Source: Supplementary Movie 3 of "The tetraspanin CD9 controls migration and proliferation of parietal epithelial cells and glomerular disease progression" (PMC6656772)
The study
Parietal epithelial cells (PECs) line the capsule around the kidney glomerulus. The authors study the membrane protein CD9 in these cells, using mouse models of glomerular disease, human biopsies and a cultured PEC line.

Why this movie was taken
It is one of six gap (scratch-type) migration movies: Cd9 shRNA or scramble shRNA PECs, each in basal conditions, with HB-EGF or with PDGF-BB. This one shows PECs transduced with a lentivirus encoding Cd9 shRNA and given PDGF-BB (10 ng/mL in the methods). Cells were grown to confluence in a two-well ibidi insert and kept overnight in 1% serum; removing the insert left a cell-free gap of nominally 500 µm. Single panel, greyscale transmitted light, no fluorescent marker. The movie covers 24 h in 49 frames, about 30 min apart (the methods mention 12 h of imaging). No clock or scale bar is visible in the first and last frames.

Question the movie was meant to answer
How do Cd9 shRNA PECs behave at the edges of a cell-free gap, and within it, over time in PDGF-BB?

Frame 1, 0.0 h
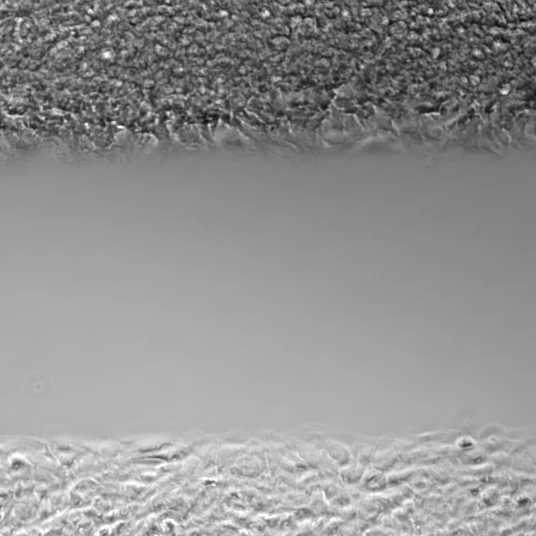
Two facing sheets of parietal epithelial cells (PECs) have just lost the barrier between them, and their edge cells now have free substrate on one side. In the healthy glomerulus PECs form a quiet, flat lining of Bowman's capsule; in crescentic disease and focal segmental glomerulosclerosis they become activated, proliferate and migrate onto the tuft. The gap imitates that call to move. PDGF-BB, acting through PDGF receptors, commonly drives Rac- and PI3K-dependent lamellipodia and chemokinesis. Because it is presumably uniform in the medium, direction must come mainly from the free edge. CD9 organises integrins and some growth-factor receptors in the membrane, so its knockdown tests whether PECs can still turn the PDGF signal into adhesion, traction and directed invasion.

At the start the gap is essentially cell-free with nearly straight margins, as expected of an insert that excludes cells without wounding them. One sheet is tightly packed with small, rough-textured cells, but its front row is flatter, with thin fan-shaped margins that suggest spreading has begun. The opposite sheet looks flatter and more spread, its border cells lying mostly along the edge; uneven illumination exaggerates this difference. A single frame cannot show motility, and knockdown is not visible here.

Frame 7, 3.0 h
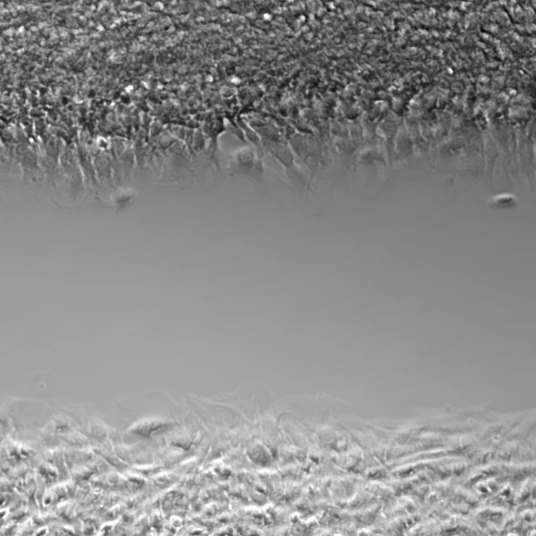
Both PEC sheets have begun to advance, mainly because their edge cells spread and elongate into the free space. In the packed sheet, front cells that were short fans now stretch perpendicular to the margin behind very thin lamellae, while the dense zone behind them has barely moved. This points to Rac/Arp2/3-driven protrusion pulling out the first rows, with little bulk flow so far. Division is unlikely to account for so even an advance in 3 h. Across from it, border cells that lay along the edge now extend broad, faint lamellae and fine processes. Here the rows just behind the edge also creep toward the gap, by very roughly 15 µm, so this sheet adds some collective flow to its spreading.

If the starting gap was 500 µm, the packed front gained roughly 50 µm and the opposite one roughly 35–50 µm, steadily and without an obvious lag. Cd9 shRNA cells therefore still polarise and protrude in PDGF-BB; whether they do so more slowly needs the scramble control. From about 2 h, two compact, thicker cells appear at the packed sheet's front. One now lies almost free just ahead of it, perhaps a cell losing its neighbours or retracting after poor adhesion.

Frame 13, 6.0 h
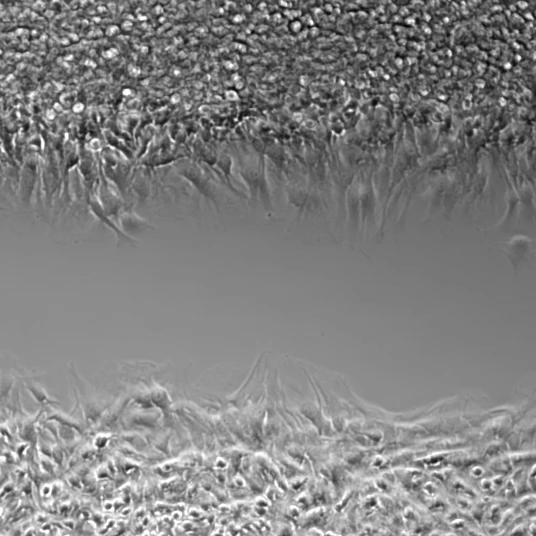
The Cd9 shRNA PECs advance faster than before, and the fronts are becoming uneven as some edge cells act as local leaders. The packed sheet's front gains roughly another 65–75 µm, against about 50 µm in the first 3 h, as more rows behind it loosen and stretch toward the gap. The dense interior shifts less than 10 µm, so spreading and recruitment of follower cells still explain most of the advance.

In the opposite sheet, a central group fans out long processes and thin lamellae, while rows behind the edge keep creeping forward. The margin beside that group hardly moves and curves inward, its cells still lying along the edge. That concave arc is probably under actomyosin tension, which would hold back protrusion there.

The nearly free compact cell moved forward steadily, by roughly 75 µm, and now extends fine processes, so it is migrating; this weakens my earlier idea of poor adhesion. Beside the other compact cell, a spindle-shaped cell pushes out from about 5 h. Rounded cells become more conspicuous within both sheets, perhaps from division or loosened attachment, though a focus change may contribute.

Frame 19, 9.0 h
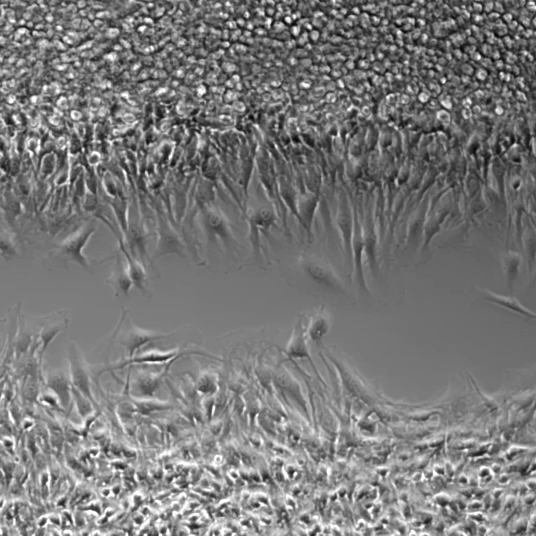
The Cd9 shRNA PECs are shifting from mainly spreading at the edge toward looser, more individual migration, and closure is still accelerating. The packed sheet's front gains roughly another 80–90 µm, more than in either earlier interval, so only about 30% of the starting gap stays open. The elongated zone has widened while the dense interior barely shifts, so more followers are loosening and entering the stretched rows. From about 8 h a second, very flat cell lies ahead of this front. The compact cell that sat beside the spindle cell probably crawls past it at 7–8 h and takes the lead; the spindle cell follows in tandem, and by 9 h two bodies lie side by side, trailing thin tethers. No division is seen there.

The first free cell keeps advancing until about 8.5 h, then stops and stretches into a spindle oblique to the gap. A follower's process reaches toward it from behind, so contact, as well as weak directional cues, could explain the turn.

Across the gap, central leaders protrude on long tails while the concave margin beside them stays pinned. Elsewhere, edge cells rearrange and one becomes a thick, taut spindle along the edge, suggesting contractile tension. The central leaders have nearly met the flat cell opposite, but I see no clear contact.

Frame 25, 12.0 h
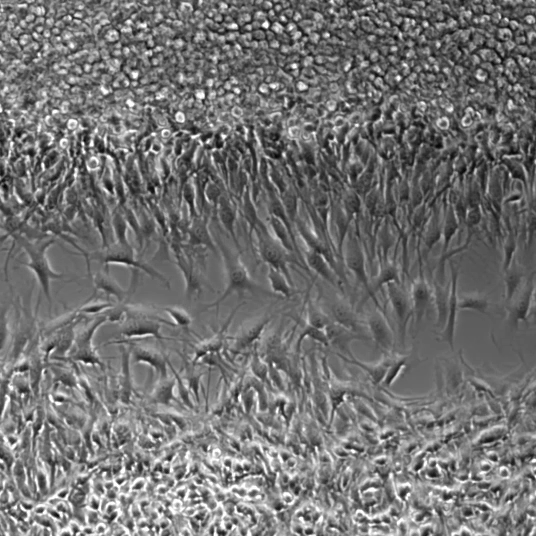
The Cd9 shRNA PECs now begin to bridge the gap, and the advance shifts from even spreading to contacts between individual leaders. At about 9.5–10 h the foremost central leader of the opposite sheet meets the flat free cell from the packed sheet. It does not simply join it: it loses its long tail, turns aside, migrates along the flat cell into the open pocket and by 11.5–12 h meets a pointed process from its own sheet's concave margin. Such a turn after collision resembles contact inhibition of locomotion, though one cell cannot prove it. Followers arrive behind it, and by 12 h elongated cells and processes intermingle across the centre, with only a few percent of the starting gap open.

By about 10.5 h, the pair that trailed tethers reaches the opposite front, forming a bowed chain. This suggests that cell contacts transmit contractile tension there. Behind that chain, a rounded clearing opens around a spread cell at 10.5–11 h, then partly fills as neighbours enter. Local traction probably pulled cells apart faster than followers replaced them.

The first free cell moves sideways without further advance, is joined by a follower at about 10.5 h and is then caught by the advancing front. The packed front advances most beside it, while the concave margin opposite remains largely pinned, leaving the largest open pocket.

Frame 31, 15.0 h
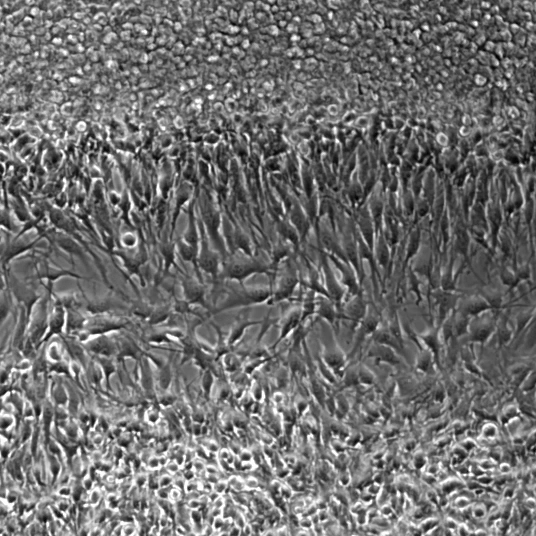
The Cd9 shRNA PECs turn the gap into a loose, continuous cell network, leaving only scattered openings. The largest pocket, beside the concave margin, shrinks through 13 h and is mostly occupied by about 13.5–14 h. Packed-sheet cells cross it while that margin advances little, so it closes mainly by invasion from one side rather than by contraction of the concave edge. The turned leader from the opposite sheet helps, spreading over the last corner along the margin at 13–13.5 h.

The deep packed interior still barely moves, as its stretched followers keep arriving. The opposite sheet's rows behind the edge have crept roughly 55–70 µm toward the gap since the start, so collective flow contributed on that side.

The bowed chain thickens as cells join it, and processes spanning the clearing behind it divide that space into smaller holes. This is consistent with sustained tension, with bridging outpacing complete covering of the substrate.

Two cells within the bridging region round up at 14.5 h; by 15 h narrow, elongated bodies occupy those sites, and another cell has rounded at the packed front. Mitosis is likely, though separated daughters are not clearly resolved. Division may now help fill the holes, but migration did most of the closing. Any CD9 effect still needs the scramble control.

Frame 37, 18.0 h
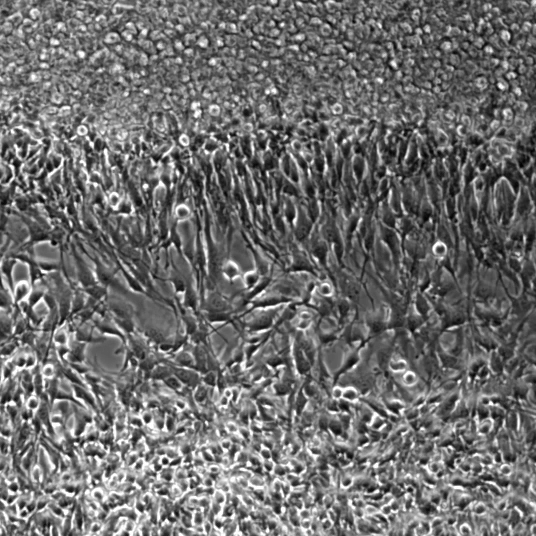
The Cd9 shRNA PECs have largely finished invading and now remodel the network they built, with division adding cells where the gap was. Rounded cells and close pairs become frequent across the bridging zone from about 15.5 h. In one case a cell rounded at 17.5 h is replaced by two adjoining bodies at 18 h, which strengthens the case for mitosis. Spread, less crowded cells and PDGF-BB probably both favour cycling, though death or detachment could explain some rounded cells.

Closure is not steady. Near the opposite front a small round opening is already present at 16 h, before the cell beside it rounds at 17 h. It widens to roughly 70 µm across by 17.5 h, as that cell changes into compact bodies at the rim, and persists at 18 h with fine processes reaching in. Tension probably tore a weak spot in the thin layer, and rounding may have widened it but cannot have started it. Farther along, another cell rounds at 16.5 h and lies as a pair to one side at 17 h; by 17.5 h a second opening occupies the place it left, so there rounding may have released the tear.

The larger smooth area next to the first hole appears to hold a very flat cell with a granular centre, so not every pale patch is bare substrate. The creep of both sheets toward the gap has now almost ceased.

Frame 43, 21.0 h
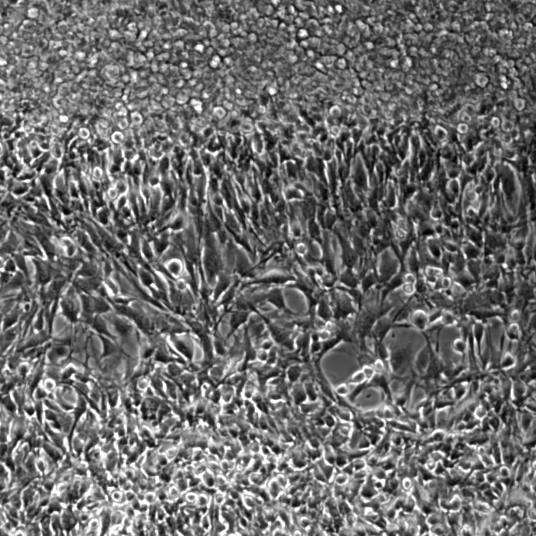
The Cd9 shRNA PEC layer is now repairing and tearing at the same time, so the former gap is covered by a thin sheet that is still mechanically unsettled. The round hole near the opposite front widens and becomes more angular, reaching roughly 85–95 µm across at about 19 h. Thin lamellae and processes already growing in from its rim then spread, and by 21 h cells occupy most of it. The slow, piecemeal covering points to crawling from the rim more than purse-string contraction.

Farther along the same zone, the second opening expands from 18.5 h, and another appears beside it at 19.5 h. Stretched cells curve around their smooth rims, consistent with tension pulling a sparse layer apart. A spindle cell hanging on the rim of the larger clearing thickens and rounds at about 20 h; two rounded bodies lie there at 20.5 h, and by 21 h a chain of about four compact cells crosses it. The doubling of bodies suggests that two neighbours divided, although tracking between frames is not certain. Rounded cells and pairs remain common elsewhere, so proliferation probably continues, while the packed interior hardly moves.

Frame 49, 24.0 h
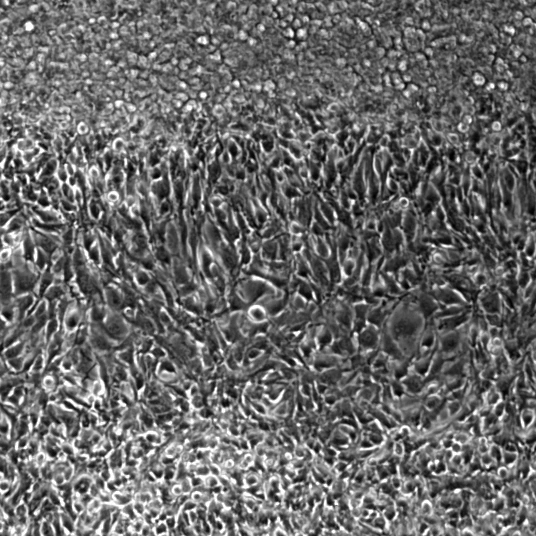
The Cd9 shRNA PECs finally cover the torn zone faster than it reopens, so the former gap ends as a nearly continuous, still uneven layer. By 21.5 h the compact cells crossing the largest clearing give way to small, flattening bodies at its rim, so most probably re-spread, as daughters do after division. Together with neighbours they cover that clearing mostly between 21.5 and 22.5 h, probably by crawling in from its rim. The openings farther along shrink more slowly, largely gone by 23.5 h.

The long, taut bundles converging in the bridging zone give way to shorter, more polygonal cells. This suggests that crowding and new contacts are spreading the tension among more cells. Instability persists, though: around 23.5 h a small smooth patch appears near cells that were rounded at 23 h, and another rounded cell sits beside it at 24 h. Very flat cells also remain.

The deep packed interior hardly moves in this interval, as in earlier ones, so the cover came from the stretched border rows of both sheets, probably helped by division. These knockdown cells can close the gap in PDGF-BB; whether CD9 loss slows them requires the scramble movie.

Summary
Confluent Cd9 shRNA PECs turned a free edge, with PDGF-BB present, into a stretched, cooperating migratory front. From 0 to 6 h, edge cells polarised and extended thin lamellae, probably Rac/Arp2/3-driven. The packed sheet's front gained very roughly 20 µm/h, rising to nearly 30 µm/h by 6–9 h, while its deep interior barely moved, so the border rows loosened and supplied followers. The opposite sheet advanced through local leaders beside a pinned, concave margin, probably under actomyosin tension, and its rows crept forward 55–70 µm in 15 h. By 9 h some cells moved individually; one that left its neighbours stopped at 8.5 h and then moved sideways.

Leaders from the two sheets met at about 10 h, one turning aside after contact, and cells formed a loose network by 12–15 h, closing the largest pocket mainly by invasion from the packed side. From about 14.5 h rounded cells and close pairs suggested division within the former gap. Between 16 and 21 h the thin layer tore and was repaired, probably by crawling. By 24 h shorter, more polygonal cells covered nearly everything.

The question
Cd9 shRNA PECs in PDGF-BB polarise at the edge, protrude, migrate both collectively and singly, bridge the gap and cover it almost completely. The open area falls to about 59% of its start at 6 h, 29% at 9 h and 3% at 12 h. This movie alone cannot show a CD9 effect, but the companion movies suggest one. With PDGF-BB, scramble cells have only about 23% open at 6 h and under 2% at 8 h, against 12.5 h here. Without growth factor, knockdown cells need about 23 h and still show openings at 24 h, while scramble cells need about 9 h. CD9 loss therefore probably slows closure from the first hours. PDGF-BB hardly changes the knockdown's first 6 h but shortens its tail, so some response remains. Each condition is one field; replicates and confirmed knockdown are needed. Division probably contributes late, so early front speed reports migration better than final coverage. Rates assume a 500 µm gap and 30 min frames.

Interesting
First, holes reopened after bridging, often near rounded cells (16–20 h). One opened before its neighbour rounded; another appeared where a rounded cell had just been. Mitotic rounding may release adhesions in a tense, sparse layer, but it cannot explain every tear. The scramble PDGF-BB frames I sampled showed no comparable late holes, though that layer was denser. Block division or lower myosin activity, and image adhesions and a nuclear marker, since CD9 organises integrins.

Second, the deep packed interior stayed almost still while its border rows stretched and thinned. In the scramble PDGF-BB movie, rows behind the edge flowed roughly 1.5–2 times farther, so CD9 loss may limit how far the edge's pull reaches. In MDCK epithelium, CD9 depletion also slows collective migration [PMC8784505]. Crowding and seeding density could explain the difference too. Vary density, and combine cell tracking with traction force and ERK imaging.

Third, a few very broad, flat cells with granular centres remain among small neighbours at 24 h. They may simply be less crowded, or they may be hypertrophic, senescent or polyploid. I am fairly sure of their size and unsure of their state. Measure DNA content, EdU uptake and senescence markers in both shRNA lines.

